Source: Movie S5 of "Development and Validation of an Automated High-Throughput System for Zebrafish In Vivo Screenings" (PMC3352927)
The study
The authors build a robotic platform that dispenses live zebrafish embryos into 96-well plates, adds compounds, images them and analyses the images. One of its two assays tests the effect of drugs on the heart.

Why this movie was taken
It is one of five example heart recordings, from an untreated embryo and from embryos given different drugs. This embryo received 50 µM nitrendipine, a calcium channel blocker. The transgenic embryos express copGFP (green) under the heart muscle promoter Cmlc2, so the green signal shows the heart. In the assay, compound is added at 48 h post-fertilization for 3 h at 28.5°C; unanaesthetised embryos are then filmed at about 27.5°C with a 10× objective, and the image is cropped around the heart. Single panel. The stated protocol is 512 frames at 30 frames per second (about 17 s), but only about half of the frames in this file are distinct, so the true interval is unsure. No clock or scale bar; the heart chambers are not labelled.

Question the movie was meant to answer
What motion, if any, does the heart show under this treatment, and in which parts?

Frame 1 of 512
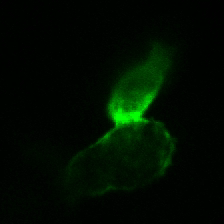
This is the two-chambered heart of a zebrafish embryo about two days old, its muscle cells marked by copGFP under the Cmlc2 promoter; blood and endocardium are unlabelled. The large sac with a thin, faint wall is probably the atrium. The narrower chamber with the thicker, brighter wall is probably the ventricle, tapering toward the outflow tract; in other work *cmlc2* is expressed strongly in the ventricle and weakly in the atrium at this age (PMC2773122). The bright waist joining them would be the atrioventricular canal, where myocardium folds inward and more labelled muscle overlaps along the line of sight.

Normally pacemaker cells at the venous inflow start each beat. Excitation crosses the atrium, pauses at the canal and then sweeps the ventricle, so the chambers squeeze in turn. At this age calcium entering each myocyte through L-type channels is reported to start the action potential as well as trigger contraction (PMC4161048). Nitrendipine, a dihydropyridine, blocks these channels, so the recording tests which muscle can still contract. In zebrafish L-type channel mutants (*island beat*), the ventricle is silent while atrial cells still twitch without coordination, so the chambers may respond differently here.

At this moment the atrium is broad and rounded, as if filled or relaxed, while the ventricle is narrower. Both remain intact and joined, but one frame cannot distinguish a phase of the beat from arrest.

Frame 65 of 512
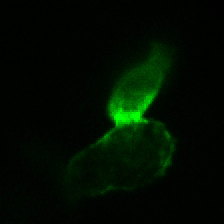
Neither chamber pumps over this interval, about two seconds at the stated frame rate. The atrium stays broad and the ventricle keeps its width, with neither the inward pull of a squeeze nor the recoil of filling. The untreated embryo filmed the same way beats about 2.6 times a second, so five or six beats should have fitted in.

The heart is not perfectly still, however. Twice, about 1.5 seconds apart, it shifts slightly, the atrioventricular canal being drawn toward the outflow end and slipping back within about 0.4 second. The shift is under a hundredth of the canal's width, too small to see by eye and roughly sixty times smaller than the wall swings of the untreated heart. It could be a feeble remnant of contraction or a push from outside the heart.

This favours arrest of pumping over a passing phase of the beat. The full atrium suggests the muscle stopped relaxed, as expected if nitrendipine blocks calcium entry and myosin is left without its trigger. The atrium lacks the twitching reported in *island beat*; the high dose may also affect other channels or pacemaker cells. The copGFP shows wall movement, not voltage or calcium.

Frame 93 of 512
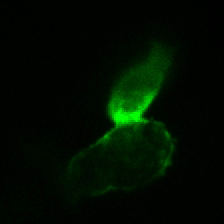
The heart stays mechanically silent for about another second at the stated frame rate, time for two or three normal beats. Neither chamber empties or refills: the atrium keeps its full outline, including the small crease in its wall opposite the canal, and the ventricle and atrioventricular canal hold their width. Small changes in copGFP brightness along the canal and the adjoining atrial wall come and go without lasting wall displacement, so they do not show local twitching.

The closer spacing of these moments makes a missed regular beat less likely, though a very brief or weak twitch could still escape. With both chambers still, there is no sign of an atrial beat failing to conduct across the canal. The block probably acts within the muscle of both chambers, or at the pacemaker as well, but wall motion alone cannot separate these.

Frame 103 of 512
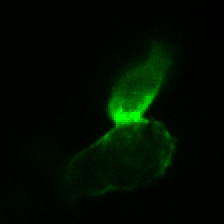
The heart does not pump through about a third of a second at the stated frame rate, roughly the length of one normal beat at this age. An ordinary contraction takes a good fraction of a beat to shorten and relax, so it should have been caught partway. Instead, the atrium keeps its filled outline and wall crease, the ventricle keeps its width up to the outflow tract, and the atrioventricular canal does not narrow.

The faint nudge of the canal toward the outflow end does recur, about 1.5 seconds after the previous one. Its even spacing makes random drift unlikely. Both chambers shift with the canal almost as one piece, so it is not a wave of shortening crossing first one chamber and then the other. A slow, very weak residual twitch remains possible, as does movement imposed from outside.

A normal beat missed between moments is now unlikely, at least in this window. The lack of any effective squeeze is consistent with nitrendipine keeping calcium from reaching the contractile machinery, but whether the pacemaker still fires remains unknown.

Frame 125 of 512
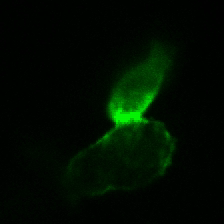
The heart remains arrested for roughly another 0.7 second at the stated frame rate, time for one or two normal beats. No part of either chamber shortens: the ventricle keeps its width up to the outflow tract, the canal holds its position, and the atrium keeps its rounded outline and crease. The copGFP at the canal varies only as much as it does from moment to moment, with no wall moving.

The chambers also do not drift in size. The atrium neither swells further nor slackens, so there is no sign of net filling from the veins, and flow has probably stalled because neither chamber pumps, although blood is unlabelled. The case for a relaxed arrest, as expected when nitrendipine withholds calcium, is stronger for the broad atrium. The narrower ventricle may simply have that shape at rest, but without a beat for comparison its resting width is unknown.

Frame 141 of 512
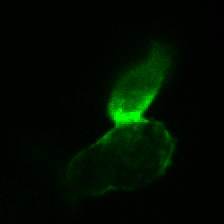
The heart still does not pump for about another half second at the stated frame rate, room for at least one normal beat. Neither chamber visibly shortens or refills, and the copGFP changes mainly by flicker. Counting from the start, almost five seconds have passed without an effective beat. The only rhythm is the faint nudge of the canal, which begins again as this interval ends, on its spacing of about 1.5 seconds.

The atrioventricular canal keeps its tight waist although no beat is squeezing it. Its narrowness is therefore probably built into the tissue, through the folded myocardium and the matrix beneath it, rather than produced by phasic contraction; steady muscle tone cannot be excluded. The labelled walls also remain continuous, so the failure to pump does not come from visible collapse or rupture of the muscle. That fits nitrendipine blocking the calcium trigger, though whether the arrest is reversible would need a washout.

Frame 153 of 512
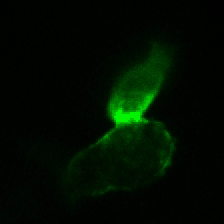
The heart still does not pump for about another 0.4 second at the stated frame rate, roughly the length of one normal beat at this age. The atrium keeps its filled outline, and the ventricle and atrioventricular canal hold their width. The copGFP at the canal and along the ventricular wall beside it flickers without any local shortening.

The whole heart makes its fourth small nudge here and settles back, moving by less than a hundredth of the canal's width. Because the chambers move almost together, the unanaesthetised body could be pushing the heart rather than the heart contracting. No larger body movement displaces it. The nudge does not settle whether the embryo is alive: zebrafish of this age are known to survive for days without circulation because oxygen diffuses in from the water. Arrest of pumping by nitrendipine remains the likeliest reading, but motion this small cannot separate a reversible block from muscle that has lost viability.

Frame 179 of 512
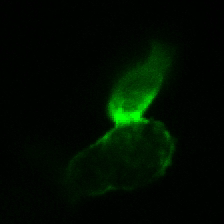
The heart remains arrested for about another 0.9 second at the stated frame rate, time for roughly two normal beats. Neither chamber shortens or refills: the atrial outline and crease, the canal and the ventricular walls all hold their positions, and the copGFP at the canal only flickers. The still window now totals about six seconds at that rate.

The completeness of the stop makes sense if the muscle depends heavily on calcium entering across its surface membrane. In other work, zebrafish heart cells are reported to rely more on this entry, and less on release from internal stores, than mammalian heart cells do. Blocking L-type channels would then leave little calcium to drive even a weak contraction. Stores may still hold calcium, but any release is too small to move the walls visibly. The movie cannot test this directly, because copGFP marks the muscle, not its calcium.

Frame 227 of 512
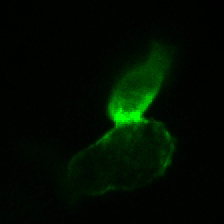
The heart still does not pump for another 1.6 seconds at the stated frame rate, room for three to five normal beats, which brings the period without an effective beat to about 7.5 seconds. The atrium keeps its outline and crease, and the canal and ventricle hold their width. The faint nudge of the canal comes once, near the start, on its usual spacing and with no clear growth.

The block shows no sign of lifting, as no escape beat squeezes either chamber. That fits a drug at steady state: the embryo had about three hours in nitrendipine before filming. Dihydropyridines are known to bind inactivated L-type channels most tightly, so block deepens in cells that sit partly depolarised. If these myocytes have depolarised, that could help hold the arrest, but copGFP does not report voltage. If the nudge is a residual twitch, it shows a rhythm of about 40 per minute that is too weak to pump; if it is passive, the muscle may be wholly silent.

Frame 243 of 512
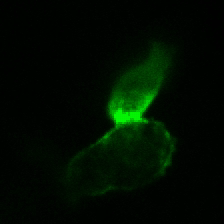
The heart still does not pump for about another half second at the stated frame rate, room for at least one normal beat, bringing the period without an effective beat to about eight seconds. The atrium and ventricle hold their outlines, apart from another faint nudge that carries the canal slightly toward the outflow end and back.

No twitch is visible at the far, tapering end of the atrium, probably the venous inflow, where a beat would begin. There is therefore no sign of a beat starting and dying out before it spreads. The labelled wall is faint at that end, however, and motion as small as the canal's would be lost there, so the source of the nudge cannot be traced. In other vertebrate hearts, L-type channels also contribute to pacemaker firing, so nitrendipine could silence the pacemaker as well as the working muscle. Equally, the pacemaker may still fire into muscle that barely contracts; separating these would need a voltage or calcium reporter.

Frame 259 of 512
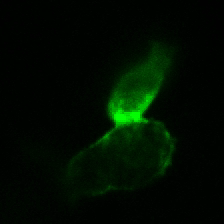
The heart still does not pump for about another half second at the stated frame rate, room for at least one normal beat, bringing the period without an effective beat to roughly 8.6 seconds. The atrium keeps its rounded outline and crease, the ventricle keeps its width up to the outflow tract, and the copGFP in the canal and adjoining ventricular wall only flickers.

A partial calcium channel block would be expected to leave some rhythm: slower or weaker beats, or an atrium beating more often than the ventricle because conduction through the canal depends strongly on calcium current. Another dihydropyridine, nifedipine, slowed and weakened three-day hearts at 100 µM without stopping them (PMC8771564). Here the faint nudge seen about every 1.5 seconds, some four times slower than the untreated beat, could be such a remnant. If so, almost nothing of its force is left. Nitrendipine at 50 µM has probably taken this heart past graded slowing to a functional stop. One dose in one embryo cannot show whether it passed through those stages, and all of this happened, if it did, before filming began.

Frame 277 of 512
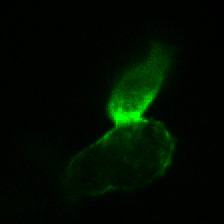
The heart still does not pump for another 0.6 second at the stated frame rate, time for one or two normal beats, so the period without an effective beat is now about nine seconds. The atrium, atrioventricular canal and ventricle hold their outlines, and the copGFP at the canal flickers with no visible wall motion. The timing is credible: at the same stated rate the untreated embryo beats about 2.6 times a second, normal for this age, so more than twenty beats are missing so far.

The muscle's steady fluorescence says little about its health. copGFP is a stable protein made before the drug was added, so it would persist for hours in cells that had stopped contracting or even stopped making it. It shows that the labelled walls are still in place, while nitrendipine block of L-type channels remains the likeliest reason they no longer pump.

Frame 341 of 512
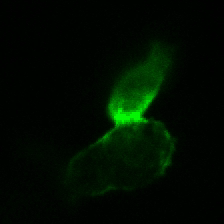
The heart still does not pump for about another 2.1 seconds at the stated frame rate, time for four to six normal beats, which brings the period without an effective beat to roughly 11 seconds. The atrium, canal and ventricle all hold their outlines. The faint nudge comes twice, about 1.4 seconds apart, and stays far too small to empty a chamber.

The chambers are mechanically linked, so a contraction in either would be expected to tug on the canal and push fluid into its partner. The canal does move slightly more than the tissue on either side of it, which would fit a feeble pull along the ventricle. The ventricle's length changes by less than 0.5 percent, however, and the motion is mostly shared by the whole heart, so an outside push fits too. A substantial contraction is excluded even in the faint inflow and outflow ends, because it would drag the canal visibly. Nitrendipine has therefore probably stopped both chambers from pumping, rather than one failing while the other pumps.

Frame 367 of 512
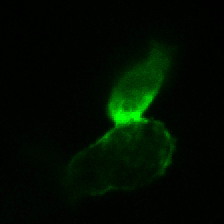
The heart stays arrested for about another 0.9 second at the stated frame rate, time for roughly two normal beats, bringing the still period to about 12 seconds. The moments here are about 0.15 second apart, well under one normal beat, so a regular beat should show different phases. Yet the atrium, canal and ventricle keep their outlines, and the copGFP in the canal only flickers.

A heart can also stop pumping because its cells contract out of step, as in fibrillation, rather than because they are silent. That would probably make the thin atrial wall ripple even without emptying the chamber, but the wall and its crease stay still. Mechanical silence therefore fits better than visible disorganised contraction, and it matches nitrendipine withholding the calcium trigger from the muscle. Electrical activity too weak or too poorly coupled to move the wall remains possible.

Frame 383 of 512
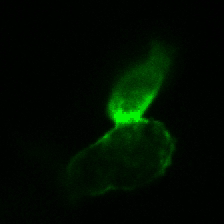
The heart still does not pump for about another half second at the stated frame rate, room for at least one normal beat, bringing the period without an effective beat to nearly 13 seconds. The atrium, canal and ventricle keep their outlines, while the canal makes another faint nudge early in the interval and slips back. The larger brightening and dimming of its copGFP is flicker, not contraction.

A stopped heart can also be locked in contracture, when calcium overloads the cells or ATP runs out and myosin cannot let go of actin. Such muscle would be expected to shrink the chamber, yet the atrium is still broad. That fits the opposite state, in which too little calcium reaches troponin and tropomyosin keeps myosin off actin, as expected under nitrendipine. The argument is weaker for the narrower ventricle, whose size before the drug is unknown.

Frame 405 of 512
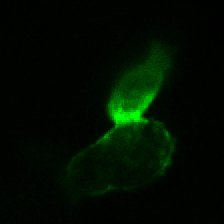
The heart stays arrested for about another 0.7 second at the stated frame rate, time for one or two normal beats, bringing the still period to about 13.5 seconds. Neither the atrium nor the ventricle shortens or refills. The copGFP in the canal looks patchier at the end, but similar patches came and went earlier in the interval while the muscle edges stayed put, so this is flicker rather than a twitch.

The quiet atrium remains the most informative part, since atrial cells in *island beat* still twitch without normal L-type channels. One possible reason for the difference is dose: in other excitable cells, dihydropyridines at micromolar concentrations can also block T-type calcium channels, which open at more negative voltages and can support pacemaking. At 50 µM, nitrendipine may therefore remove a second calcium route that the mutant retains. The movie cannot test this, and atrial twitches too small to resolve remain possible.

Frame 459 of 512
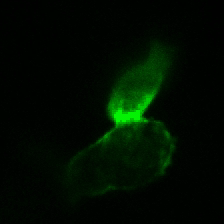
The heart still does not pump for another 1.8 seconds at the stated frame rate, time for about four or five normal beats, bringing the period without an effective beat to just over 15 seconds. The atrium keeps its broad outline and crease, and the ventricle keeps its width. The canal makes one faint nudge early and is making the next as the interval ends, still about 1.5 seconds apart. Its more uniform copGFP at the end is flicker near the top of the signal's range rather than muscle bunching up, since the canal does not narrow.

A stop like this would matter beyond circulation if it lasted. In other zebrafish work, back-and-forth blood flow through the canal induces *klf2a* in the endocardium and helps shape the valves, with greatest sensitivity at 36 to 48 hours, just before this age (PMC2773122). With neither chamber pumping, that cue has probably been lost here. The endocardium is unlabelled and seconds are far too short to see valve growth, so the movie cannot show this consequence.

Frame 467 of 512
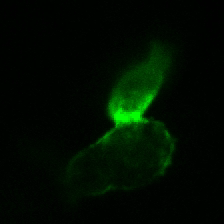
The heart still does not pump for about another quarter second at the stated frame rate, less than one normal beat, bringing the period without an effective beat to roughly 15.5 seconds. The canal slips back from its latest faint nudge, carrying the neighbouring ventricular and atrial walls with it by far too little to see by eye. No ordinary twitch appears, and the visible brightening and dimming of the copGFP is flicker.

Another possible cause of a pause would be a reflex, such as vagal slowing in a disturbed, unanaesthetised embryo. That is unlikely here: in other zebrafish work, nervous control of heart rate appears only days later, and the heart at this age beats on its own pacemaker. A stop this long therefore probably arises within the heart itself, consistent with nitrendipine acting directly on its muscle, its pacemaker cells or both.

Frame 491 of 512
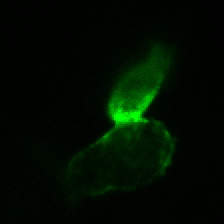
The heart still does not pump for about another 0.8 second at the stated frame rate, time for roughly two normal beats, bringing the period without an effective beat to just over 16 seconds. At moments about 0.13 second apart, the atrium keeps its broad outline and crease, the ventricle keeps its width, and the canal's copGFP flickers without its edges visibly moving. This interval falls between two of the canal's faint nudges.

Excitation has probably failed along with contraction. In other zebrafish work at 54 hours, nifedipine suppressed both voltage and calcium signals in atrium and ventricle, while the sodium channel blocker quinidine had no observable effect; sodium current takes over the ventricular upstroke only around four days (PMC4161048). At this age a calcium channel block should therefore remove the action potential itself, not just its plateau, which would silence both chambers. Hearts in that study restarted when nifedipine was washed out. Nitrendipine probably acts the same way, but this movie reports neither voltage nor recovery, and weak residual excitation could accompany the nudges.

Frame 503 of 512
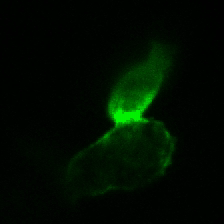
The heart still does not pump for about another 0.4 second at the stated frame rate, roughly one normal beat, bringing the period without an effective beat to nearly 17 seconds. Neither the atrium nor the ventricle visibly shortens or recoils as the canal begins another faint nudge. The canal's copGFP ends more evenly bright, near the top of its range, which is flicker.

With the recording almost over, no pumping beat is visible in any labelled part of this heart. What remains is a rhythmic shift of under a hundredth of the canal's width about every 1.5 seconds, strongest at the canal and largely shared by both chambers. Its cause is open. A broad atrium with intact walls fits relaxed muscle deprived of its calcium trigger by nitrendipine. Attributing the arrest to the drug rests on its known action and on comparison with untreated embryos, because this movie has no pre-drug beat. Whether the pacemaker still fires, and whether the muscle would recover after washout, remain open.

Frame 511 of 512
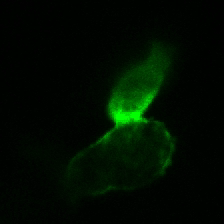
The heart ends the recording without having pumped. In this last quarter second or so at the stated frame rate, less than one normal beat, the canal completes a final faint nudge and starts to slip back. The atrium keeps its broad outline and crease and the ventricle its width, while the canal's copGFP dims slightly and turns patchier, the same flicker as before. The period without an effective beat now spans the whole movie, about 17 seconds.

With no visible contraction shaping them, the chambers probably hold their form passively, through the elasticity of the muscle wall, the matrix beneath it and any remaining fluid pressure. This would explain how a heart can look intact while doing no pumping. No pumping motion is therefore seen in either chamber, most simply because nitrendipine denies the muscle its calcium trigger. The only motion is twelve nudges, at about 40 per minute and too small to see by eye. They may be a last trace of contraction or movement imposed on the heart. Pacemaker activity, viability and reversibility remain untested.

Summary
In the two-day zebrafish heart, pacemaker cells at the venous inflow normally start each beat. Excitation crosses the atrium, slows at the atrioventricular canal and then sweeps the ventricle. At this age L-type calcium channels are reported to start the action potential (PMC4161048), and they admit the calcium that lets myosin pull on actin. Nitrendipine blocks these channels, and this embryo was probably already at steady block when filming began.

The heart showed no pumping beat from start to end, about 17 s at the stated frame rate; the untreated embryo made about 45 beats in the same number of frames. The broad chamber, probably the atrium, kept its outline and wall crease, and the narrower, probable ventricle and the canal kept their widths. A faint rhythmic nudge remained. Twelve times, about every 1.5 s, the canal was drawn toward the outflow end and slipped back, by under a hundredth of its width. The larger copGFP changes at the canal were flicker. The broad atrium fits relaxed muscle short of calcium better than contracture; the ventricle's state is less certain. The labelled walls stayed intact, but copGFP does not report calcium, voltage or viability.

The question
The heart shows no effective contraction in either chamber. The only motion found is a tiny shift at about 40 per minute, four times slower than the untreated beat and roughly sixty times smaller than its wall swings. It is largest at the canal and largely shared by both chambers; the faint inflow end is too dim to judge. Frames 1, 141, 259, 405 and 511 look alike by eye, while shifts peak near frames 7, 53, 99, 143 and onward to 504. A feeble residual twitch, a push from the body and a disturbance of this recording all remain possible; the untreated and lidocaine recordings show no such rhythm. No normal-rate beat was missed. The movie does not establish the cause of the arrest: there is no pre-drug beat or washout, so attribution to nitrendipine rests on its known action and the untreated comparison.

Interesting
First, the probable atrium fails as completely as the ventricle, whereas atrial cells in *island beat* mutants still twitch. In other work at 54 hours, nifedipine suppressed voltage and calcium in both chambers and washout restarted the heart (PMC4161048), so acute block may be enough. Effects of 50 µM nitrendipine on T-type channels or the pacemaker are further guesses. Dose series in wild-type and mutant embryos, with calcium or voltage imaging, would test this.

Second, a slow rhythm persists with almost no force. The canal moves slightly more than either end of the heart, which hints at a weak pull along the ventricle, but most of the motion is shared, as a passive push would be. Confidence in the rhythm is high and in its source low. Imaging calcium alongside a fixed landmark in the body would separate these.

Third, the canal keeps its tight waist without a beat, and the atrium is broad while the ventricle is narrow. The waist is probably held by folded myocardium and matrix, though steady tone remains possible. Blood may have pooled on the venous side, or the ventricle may be stiffer; confidence is low because the resting sizes are unknown. Filming one embryo before drug, during arrest and after washout, with labelled blood, would test this and reversibility.

